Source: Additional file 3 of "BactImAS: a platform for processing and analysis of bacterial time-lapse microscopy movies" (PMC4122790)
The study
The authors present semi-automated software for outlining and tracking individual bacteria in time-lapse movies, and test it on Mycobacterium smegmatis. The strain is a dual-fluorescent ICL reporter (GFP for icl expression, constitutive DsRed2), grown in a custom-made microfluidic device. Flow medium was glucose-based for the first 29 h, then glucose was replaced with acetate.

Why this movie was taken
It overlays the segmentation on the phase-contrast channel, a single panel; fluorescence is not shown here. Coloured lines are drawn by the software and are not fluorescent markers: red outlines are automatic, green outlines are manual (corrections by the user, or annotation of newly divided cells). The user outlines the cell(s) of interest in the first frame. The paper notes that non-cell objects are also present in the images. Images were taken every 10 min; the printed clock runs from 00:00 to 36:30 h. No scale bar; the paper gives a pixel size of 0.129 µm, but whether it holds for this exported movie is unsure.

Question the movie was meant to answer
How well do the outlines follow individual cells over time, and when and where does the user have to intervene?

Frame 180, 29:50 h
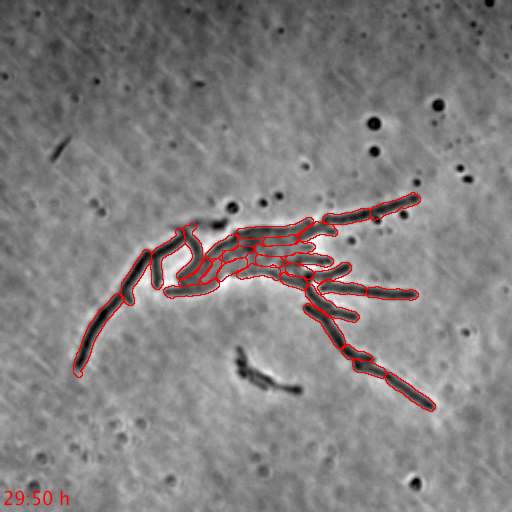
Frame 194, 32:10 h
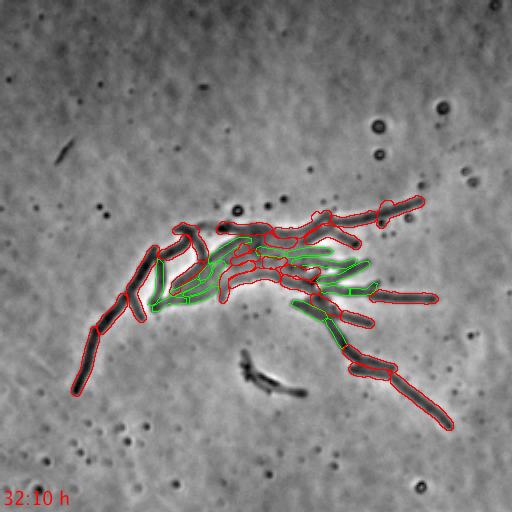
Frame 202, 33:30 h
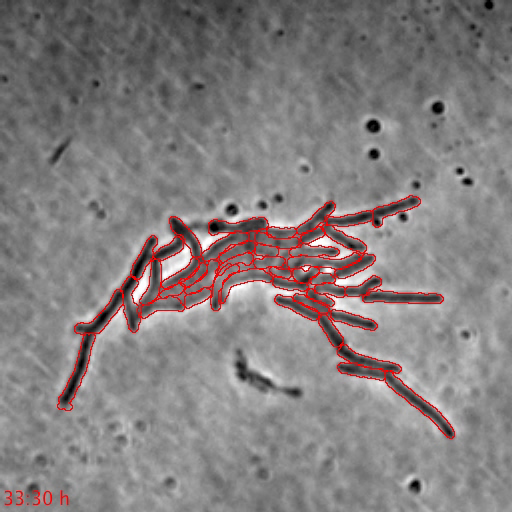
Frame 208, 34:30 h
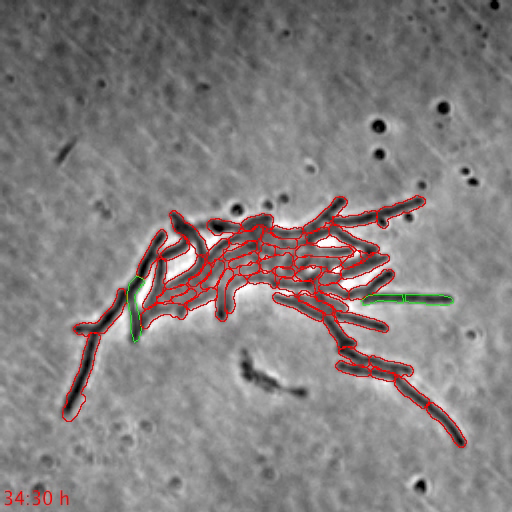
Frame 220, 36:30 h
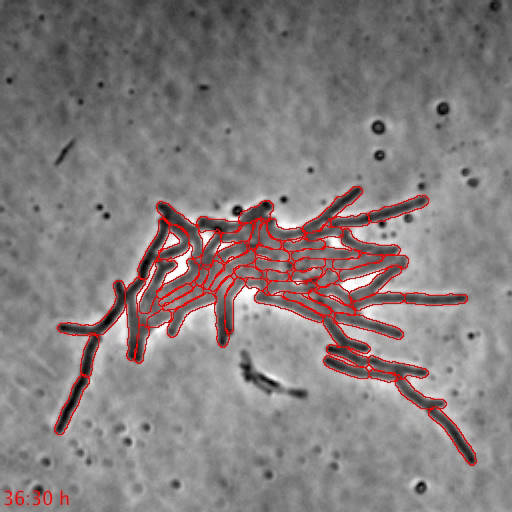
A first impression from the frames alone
One sister pair stops elongating at the acetate switch for over five hours while neighbours keep growing, then creeps forward. Frames: this chain end lengthened steadily until about 29:30, then kept nearly the same tip position to about 35:00 while other free tips advanced; a few percent of advance follows. Earlier notes on the companion recording (not visible here) report that its icl-driven GFP stays well under half that of other chain ends, its DsRed keeps brightening, and its GFP rises in the last hour or so. Established: growth on acetate requires the glyoxylate shunt, and genetically identical cells can differ in lag after a carbon shift. Inference: this is a live, slow-adapting pair whose two sisters share the state, so the cause may be inherited from their mother. Cause and effect are open: failed icl induction could cause the arrest, or a general arrest could limit induction. Damage or contact with the nearby particles are alternatives, though contact alone would not readily explain low GFP.

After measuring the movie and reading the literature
Two sister bacteria stall after a food switch
In one movie, after the food was changed from glucose to acetate, one pair of sister bacteria at the end of a growing colony stopped lengthening for about five hours while two other measured chain ends kept growing, and the outer sister crept forward again at about the time its acetate-use gene reporter rose.

The event is real, and it is one pair in one field. What cannot be tested comes first: there is no glucose-to-glucose control, no second field and no return to glucose, so trigger, mechanism and inheritance stay open.

The last two cells at the upper right end, outlined as separate at 27:40, pushed their free tip forward steadily on glucose. Forty minutes after the acetate label appears (28:50) the tip stops, at 29:30, in phase and DsRed alike. It then stays still for about five hours, -0.05 +/- 0.04 px/h against +4.3 before. Of three chain ends tracked, this is the only one to stop; the others keep about 70% and 90% of their speed.

GFP lies on the same RNA as icl. In the pair it first rises with everyone else's, from 172 to 300 units, then stalls for four hours while the two other ends climb to two to three times that level. DsRed doubles, but slow DsRed2 maturation (established knowledge) after dilution stops could explain much of it, so it is not proof of active synthesis.

Near 34:30 the outer sister's GFP turns upward and its tip creeps at 0.11 um/h, the two breaks lying within the fit error of each other. The inner sister's GFP follows roughly an hour later, with a step at the division site; its growth was not measured. Death is unlikely.

Several results speak against a simple story of missing ICL. The pair had higher GFP/DsRed than the other ends before the switch, its GFP started to rise before the tip stopped, and in Fig 5A other dim branches still divide. GFP did not accumulate even at basal pace, as a general stop would also give. Particle contact is weak: the tip had passed the first particle at full speed.

The source paper draws what is almost certainly this pair in Fig 5A, 2 of about 26 branches, with matching birth times, and comments only on heterogeneity in general. Abrupt arrest, variable lag, recovery tied to induction and correlated sisters are established in E. coli (PMC3640066), and non-growing cells after glucose-to-acetate too (PMC4299493). What remains is a timed mycobacterial example of stalled induction and staggered GFP recovery.

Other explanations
1. General arrest or reversible damage that limits induction (about 20%). For: GFP flat for hours; DsRed rise can be slow maturation after dilution stops (established knowledge that DsRed2 matures slowly; a check found no value for bacteria). Against: GFP and the tip restart unaided. Not separable from the best explanation on mechanism.

2. Contact with or sticking to the particles (about 8%). For: two particles touch or nearly touch the pair. Against: the tip passed the first particle at about frame 155 at full speed, the stop came over 20 frames later, and contact does not predict low GFP.

3. Late or local acetate delivery (under 5%). Against: the first GFP step comes with everyone else's, and adjacent or equally exposed ends induce and grow.

4. Drift, focus or outline artefact (under 2%). Against: outline-free phase and DsRed agree to half a frame. Outlines do bulge onto the particle, so outline areas are unreliable.

5. Glare from bright neighbours. Real near the proximal end; unlikely for the distal sister, whose rise survives local background subtraction and is highest away from the bright cells.

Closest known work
Nearest opened: PMC3640066, E. coli glucose-to-lactose in a microfluidic device. Abrupt arrest, broad lags, about 5% of lineages not recovering, recovery tied to reporter induction (r2=0.85, n=185), sister delays correlated (r2=0.52). Same pattern with real statistics; differs in species, sugar and gene.

PMC4299493 (opened): E. coli glucose-to-acetate splits into growing and dormant cells after the shift. Same switch, different species, mainly flow cytometry.

PMC4122790 (source, opened): the pair is drawn in Fig 5A, not described.

PMC7738171 (not opened): bimodal lags, glucose-to-lactose. PMC13298992 (not opened): growth-arrested M. tuberculosis in acid.

Left as new: one timed mycobacterial example, with induction that starts and stalls and with sisters whose GFP recovers at different times. My searches found no mycobacterial single-cell study of glucose-to-acetate lag; they were few.

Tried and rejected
Tracking: phase thresholds failed for the lower-right and left tips and dropped frames elsewhere, so DsRed was used; the left tip failed there too. Slopes printed in a check used 0.258 um/px and are double the true values.

Against or weakening my reading: (a) the other ends also changed speed; the middle-right one slowed to about 70%, with a poorly fitted break before the label, so a mild slowing is not unique to the pair; (b) pre-switch GFP/DsRed was higher, not lower, in the pair; (c) its GFP began to rise before the tip stopped; (d) DsRed shows a broad slope change near frame 172, before the arrest; (e) leftmost branches in Fig 5A are dim yet divide. 

Withdrawn: my earlier remark that the pair grew faster than others before the switch; the value was 5.5 px/h over frames 150-174 by one method but 4.3 over 160-176 by another.

Proximal-sister GFP with local background dips near frame 212 because a bright neighbour enters the strip, and its fitted break (215) is unsafe; only the lag is kept. No repeated frames. A check returned nothing; checks stopped before their last lines.

